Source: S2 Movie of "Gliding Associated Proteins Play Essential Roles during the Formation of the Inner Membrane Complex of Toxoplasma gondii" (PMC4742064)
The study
Toxoplasma gondii is a single-celled parasite that multiplies inside host cells. The inner membrane complex (IMC) lies beneath its plasma membrane and anchors the motor machinery (glideosome) used for gliding and invasion. The authors remove glideosome components, including GAP40, by rapamycin-induced DiCre excision or gene disruption, and examine the parasites during intracellular growth.

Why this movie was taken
It is the control for films of parasites that have lost gap40. The strain is loxPgap40, in which the only gap40 copy is flanked by loxP sites but still present. Parasites growing in human foreskin fibroblasts were transiently transfected with IMC1-tomato (red), which marks the IMC. It is a single panel of red widefield fluorescence; host cells are not labelled. There are 36 frames and no printed clock; the methods give one frame per 7 min for video microscopy, so about 4 h if that applies here. Scale bar 5 µm.

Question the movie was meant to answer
How does the IMC1 signal change over time in living parasites that still have gap40?

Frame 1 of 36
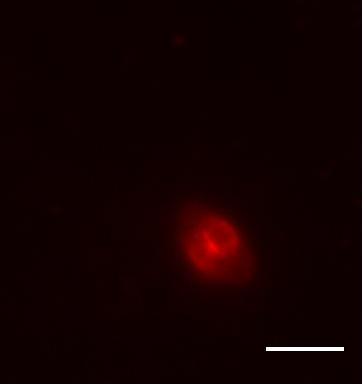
Toxoplasma builds its surface from a plasma membrane over flattened sacs, the inner membrane complex (IMC), which are braced from inside by a filament meshwork containing IMC1. GAP40 spans the IMC membrane and helps anchor the gliding motor. The IMC also shapes new cells: in endodyogeny, known from other work, two daughters assemble their own IMC scaffolds inside the mother, elongate around the divided nucleus and organelles, then emerge as the mother's IMC is taken apart and partly recycled. A full cycle takes roughly 6 to 8 h, so about 4 h could catch budding, emergence or the growth between them. Because gap40 is still present here, the movie shows how IMC1 behaves when that protein is available, the baseline for judging its loss.

The parasite is probably already dividing. IMC1-tomato outlines two rounded compartments that meet along an intense central seam, where two adjacent walls would add their signal. A fainter envelope about 6 µm long extends past both ends, as expected of a mother's IMC around two brighter daughter buds. Two sister parasites lying side by side, with out-of-focus light around them, could look similar in widefield; emergence or new buds in later frames should decide. The unlabelled host cell and vacuole are not visible.

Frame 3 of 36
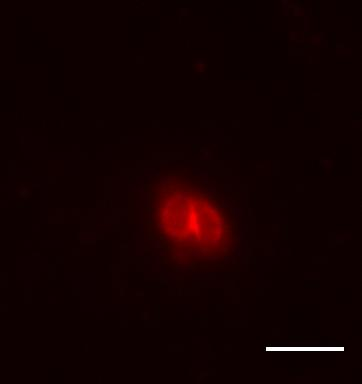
The two IMC1-lined compartments stay paired as they turn together, so they are probably physically coupled: either daughters inside one mother or sisters pressed together in one vacuole. The seam keeps its place between them while its axis rotates, and the pair shifts by about 2 µm. The vacuole settling or the host cell moving could carry them passively, and nothing here requires active gliding.

Each compartment now has a clearer rim, about 2 µm wide and 3 µm long. That is short for a mature tachyzoite (about 6 µm in other work), which favours growing daughter scaffolds, although a parasite tilted toward the viewer would also look short. The strong seam still fits two adjacent IMC walls adding their signal. Its dimming and return, along with the changing faint envelope, accompany a loss and recovery of focus, so they do not show IMC1 being lost, added or recycled from the mother. Neither emergence nor new budding is visible yet.

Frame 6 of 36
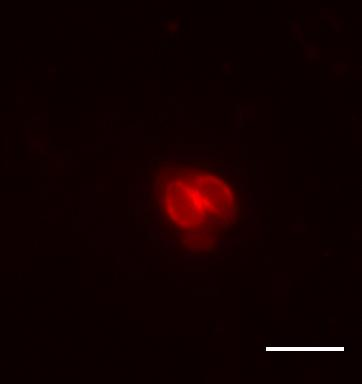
The two IMC1-lined compartments are probably daughter scaffolds still held together within, or by, leftover mother cell body. When focus is sharp, IMC1-tomato draws a rim around each and a shared seam. Weaker signal with its own edge also extends beyond the rims, so this material is not just blur. By now part of it forms a rounded lobe about 2 µm wide, below the notch between the compartments. Mother cytoplasm not yet enclosed by the daughters would fit, with the faint signal coming from the old IMC or unassembled IMC1-tomato. A residual body joining two sisters, or another parasite deeper in the vacuole, could look alike.

The straight seam has become oblique and tapered as the compartments splay at one end. This could mean early separation, but tilting would do the same. Neither compartment has clearly lengthened beyond about 3 µm, so growth is not demonstrated and emergence remains unproven.

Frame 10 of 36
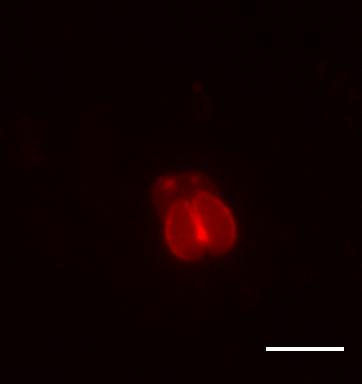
The two IMC1-lined compartments are probably growing, and they have shifted within a shared body or begun sliding out of it. Each lengthens step by step, from about 3.4 µm at the start of the interval to about 4 µm, and the pair also widens, from about 4 to 4.6 µm across the seam. Tilt could lengthen an outline but would not by itself make it broader as well, so IMC elongation is now the better reading, though one compartment rolling out from behind the other could still add width.

Weak IMC1-tomato signal stays around their far end while they move away from it, exposing a broad, dome-shaped remnant. The lobe on the opposite side is lost from view as the pair turns and one compartment moves into its place. That happens in about one frame interval, which favours rearrangement over disassembly. The compartments splay and then close again, so the splaying I suggested was early separation was probably tilt.

One focus, then a second, brightens inside the dome. They could be IMC1 gathered from a mother's old IMC, residual-body material, or early buds in another parasite lying deeper. Only growth into cups or rims would support budding, so emergence remains plausible but unproven.

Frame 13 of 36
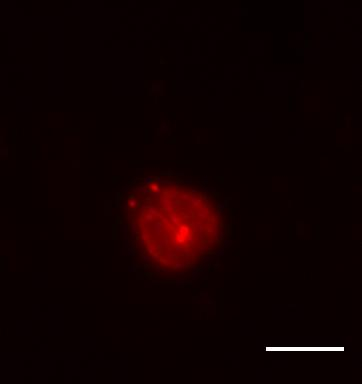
IMC1 is gathering, or coming into view, at a few discrete sites, which fits recycling of an old mother IMC better than the start of new scaffolds. The two spots in the dome sharpen to about 0.5 µm by the next frame and then persist even as the rims blur. Their spacing wavers around 2 µm without a trend, and neither opens into a ring or cup. They sit at the dome's outer margin, whereas in other work daughter buds begin inside the cytoplasm beside the mother's nucleus (PMC4134349). Compact remnant material is therefore likelier than a bud pair, although a deeper parasite seen in projection could still mislead.

Between the compartments, the seam gives way to an intense focus about 1 µm across, away from the dome, sometimes resolving into two lobes. Nearer the dome, the seam separates into two thinner walls. Overlapping walls therefore cannot explain all the seam's brightness, as I first suggested; a separate IMC1-rich body, perhaps a residual body or another bud pair, probably contributes.

The compartments turn together and now measure about 4.5 to 5 µm, so the lengthening seen before continues into this interval. Their dome-side tips also part by a clear notch. Both changes fit daughters still elongating and beginning to separate, but completed emergence is not shown.

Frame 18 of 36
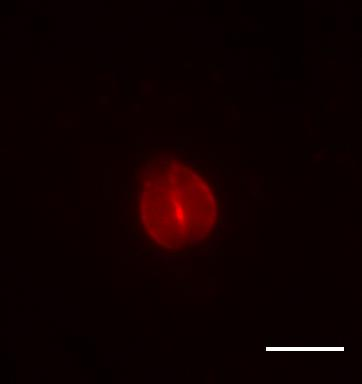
The two IMC1-lined compartments now fit together as a compact pair, probably two sister parasites or late daughters lying side by side, and their rapid lengthening has stopped. The one with the clearer rim tapers to a point at the dome end, and each stays at about 4.5 to 5 µm, the length already reached before this interval. This approaches the length and shape of a tachyzoite. The turn between the first two frames brings the pointed tip into clearer view rather than adding length.

The dome's paired spots have almost gone by the next frame and do not return, while the rims sharpen. They probably lie at another depth, and their loss is not evidence of disassembly; no bud has been seen to grow from them. The dome fades more gradually as the compartments come to fill its place, which could be remnant material being used up or slipping out of focus.

The intense IMC1-rich body stays in the seam, now a narrow streak instead of two lobes, as if seen edge-on or squeezed between the walls.

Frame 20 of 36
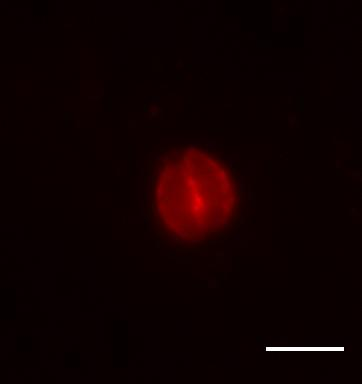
The two parasites now look more like separate, complete cells pressed side by side. IMC1-tomato traces the second compartment's dome-end rim as it rounds off, leaving a notch between it and the neighbour's pointed tip. The pair stays about 5 µm long and drifts about 1.3 µm as a unit, so the clearer outline probably reflects better focus rather than IMC growth, and the renewed blur by the current frame is also optical.

The faint material capping the notch is reduced but still present. Together with the separate tips, this fits daughters that have largely used up or left the mother's body, though I cannot distinguish that from sisters formed before filming.

Which end is apical is uncertain. In other work, mother remnants collect in a residual body at the daughters' basal ends and are soon used up (PMC9103881), and young scaffolds taper at that end too. If the cap is such a remnant, the pointed ends are basal. The intense IMC1-rich focus then lies toward the apical half of the seam and is unlikely to be a residual body. If the pointed ends are apical instead, the focus is on the basal side but the cap is left unexplained. No new buds are visible.

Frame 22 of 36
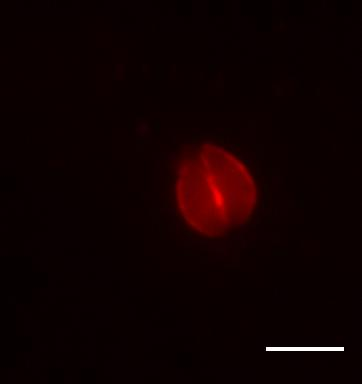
The two parasites stay side by side as separate IMC-bounded cells, staggered along their shared wall. The notch at the end opposite the pointed tip, present since much earlier, is crisp again, with one parasite's rounded end reaching past its neighbour's. Each rim now reads as a smoother line and the outlines stay about 5 µm long, so better focus and a slight turn explain the change better than IMC growth or sliding. The pair moves about 1.3 µm as a unit, probably carried passively by the vacuole or host cell.

The bright IMC1-rich streak keeps its place in the seam, but the wall continues about 1.5 µm beyond it to that notch. This weakens my residual-body reading further, since a basal connection should lie nearer an end of the cells; tightly pressed walls seen edge-on may contribute more.

Only diffuse signal fills the interiors, with no cups or rings, so new budding is not evident. Faint material still caps the shorter tip.

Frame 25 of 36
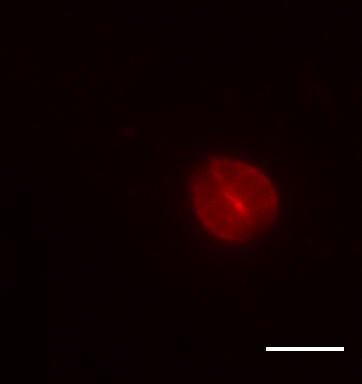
The two parasites remain coupled, and their IMC1 pattern changes in a way that could precede a new round of budding or simply reflect a different view of the same IMC. By the last two frames the rims are weaker relative to the interiors, which turn from smooth to faintly mottled, with a small spot in the rounder parasite near the seam. Early daughter scaffolds inside each parasite would add internal IMC1, but no cup or ring has formed. Focus shifting toward the curved upper or lower IMC would also soften the rims and fill the interior, and remains the simpler reading.

The pair turns by roughly 15° and moves about 1.4 µm without clearly lengthening. A faint speck nearby moves the other way, so stage drift alone cannot explain this; vacuole or host-cell motion probably does. The bright seam focus turns with them, while the wall beyond it and the notch between the rounded ends blur away, so this is not evidence of fusion or lost IMC.

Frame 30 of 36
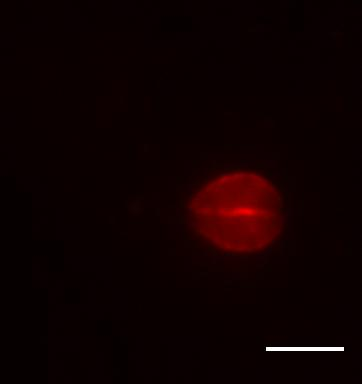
The two parasites remain a coupled pair of IMC-bounded cells, and the possible sign of budding has not held up. The mottled interiors and the small spot give way to smooth interiors and crisp rims one frame later. Mottling returns only as focus is lost, then fades again by now. It therefore probably comes from the curved upper or lower IMC, not from new daughter scaffolds; no cup or ring forms.

The pair turns as a unit by roughly 55°, fastest in the second half of the interval, with little net movement along its own axis. Rotation of the vacuole or host-cell motion could do this, so gliding need not be invoked. The stagger between the parasites is less obvious, and they now look almost mirror-symmetric. Each is still about 5 µm long, so no further IMC elongation is seen.

The IMC1 seam now runs nearly end to end and tapers smoothly from its bright stretch. This further favours two pressed IMC walls seen edge-on over a separate residual body.

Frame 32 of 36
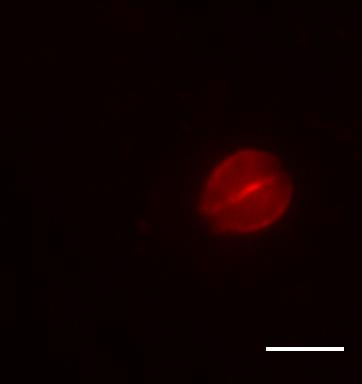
The two parasites keep turning as a coupled pair, and the separation between their pointed ends is easier to see. By the current frame a notch lies between two tips about 1.5 µm apart, and the seam's weak continuation runs to only one of them. The notch is no deeper than before; the second parasite's tip has mainly become sharper, so better focus or tilt explains this more simply than the cells parting. The seam stays brightest farther back, where the parasites remain closely apposed, which fits the reading of two adjacent IMC walls adding their signal.

If the pointed ends are apical, the arrangement resembles sister tachyzoites in other work, which spread apically while still joined basally. If they are basal, a narrow bridge between these tips would be expected, and this marker would not necessarily show it.

The turn is fairly steady, roughly 30° in total, with a shift of about 1.3 µm, so passive movement of the vacuole or host cell still suffices. The pair stays about 5 µm long and the interiors lack cups or rings, so neither IMC elongation nor new budding is shown.

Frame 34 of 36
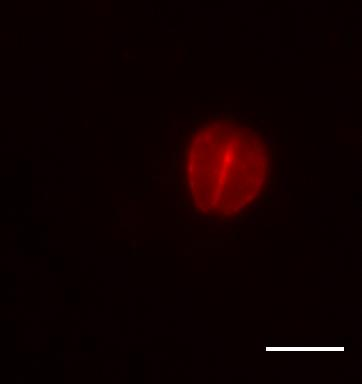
The two parasites turn as one unit without visibly separating or starting a new division. The notch between their pointed ends is still clear after the first step, then becomes shallow by the current frame, and the IMC1 seam now runs straight into it. A change this abrupt suits tilt, although a brief flexing between the cells could look similar. The gap is therefore weak evidence about how the sisters are joined or which ends are apical.

The turn totals roughly 40 to 45°, somewhat more than in the previous interval, and is shared about equally between the two steps, with a shift of nearly 2 µm. The vacuole rotating or the host cell moving would explain this without gliding. The brightest part of the seam keeps its place in the half nearer the rounded ends, so a local IMC1-rich body at or near the shared wall remains possible alongside pressed walls.

The pair is still about 5 µm long. A small spot near one rounded end appears only now, and no cup or ring supports budding.

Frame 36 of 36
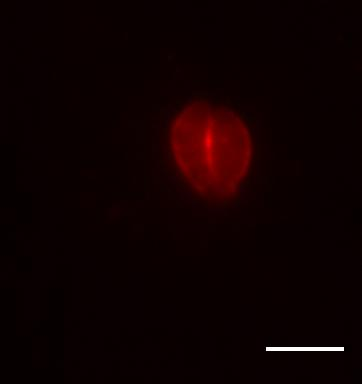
The two parasites end the movie as a coupled pair, each still bounded by an IMC1-lined rim, with no sign that the scaffold is breaking down. They turn roughly 16° more and shift about 1.5 µm, mostly in the first step, so whatever carries them, probably vacuole or host-cell motion, is slowing. The notch between the rounded ends is clearer again, while the seam fades short of the pointed ends, where dim material fills the gap. Tilt explains this better than the cells separating. The small spot near one rounded end does not persist, and no cup or ring forms.

Over the whole movie, each outline goes from about 3 to 5 µm, almost all of it in the first third, and the pair also broadens from about 3.5 to 5 µm. The faint surrounding material largely disappears. Growth in both directions makes daughters elongating and a mother's body being used up the best reading, since tilt alone would not broaden the pair. Emergence itself remains unproven, because refocusing could hide leftover material and no division was followed from bud to release. With gap40 present, the firmer baseline is a continuous IMC1 rim and a lasting side-by-side pair. The bright seam focus remains unexplained.

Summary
Toxoplasma shapes its cells with the IMC, flattened sacs braced by an IMC1-containing meshwork. In endodyogeny, known from other work, two daughters build their own IMC inside a mother over about 3 h, emerge, and mature for about 2 h while hers is dismantled and partly recycled (PMC4134349). Companion films of the study carry clocks that advance 7 min per frame; at that rate this movie lasts about 4 h. At 0 min, IMC1-tomato outlines two compartments about 3 µm long, with fainter material extending beyond them, probably daughters in a mother's body. By about 63 min (frame 10), the compartments measure about 4 µm and part of that material forms a dome at one end. By about 77 min (frame 12) they reach 4.5 to 5 µm, and lengthening then nearly stops. By about 133 min (frame 20), the dome is nearly gone and two cells about 5 µm long lie side by side. They remain coupled at about that length and turn together until the end at 245 min. This fits late daughter growth and emergence, but emergence itself is not resolved. No new buds appear.

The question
The movie answers partly. With gap40 present, IMC1 stays in rims around two parasites throughout; gaps and blurring are brief and recover with focus. The outlines lengthen from about 3 to 5 µm while the pair broadens from about 3.5 to 5 µm, mostly before frame 13. Growth in both directions favours daughters enlarging over a change of tilt. Signal outside the rims (frames 1, 6 and 10) dwindles by frame 20 and is largely gone by frame 30. This probably reflects a mother's IMC being lost or reused, though material leaving focus could look similar. Scaffold persistence is the firm result. In a companion film of parasites induced to lose gap40, IMC1 rims around a group of parasites start intact, then give way to bright internal masses from about 200 min. The contrast is suggestive, but one control vacuole, at a different stage and never followed from bud to emergence, cannot by itself show what GAP40 contributes.

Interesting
First, an IMC1-rich focus stays in the shared seam and turns with the pair (frames 10, 20, 30, 36). Pressed walls also make bright seams in the companion film before its rims fail, but those are fairly even along their length, so a local IMC1 store may contribute here. A residual body should sit at the basal ends (PMC9103881), and this focus lies well inside the seam. I am confident it persists, not of its origin. Confocal z-stacks or electron microscopy, with plasma membrane and apical markers, would test this and settle which ends are apical.

Second, the pair turns by roughly 165° between frames 20 and 36. A faint speck 5.5 to 8 µm away swings around it in the same sense, by about 95°, partly because the pair itself moves. The host cell or its cytoplasm may therefore be turning and carrying the vacuole. The pair's rotation is clear, its cause uncertain. Labelled host microtubules and vacuole membrane, with actin-myosin inhibition, would separate host from parasite forces.

Third, two IMC1 spots appear at the dome's margin around frame 10 and vanish after frame 13. Their place at the edge, and their failure to open into cups, favour recycling mother IMC over early buds, but deeper structures are possible. My confidence is low. Photoconvertible IMC1 with a centrosome marker, imaged in z-stacks, would distinguish old from new scaffold.

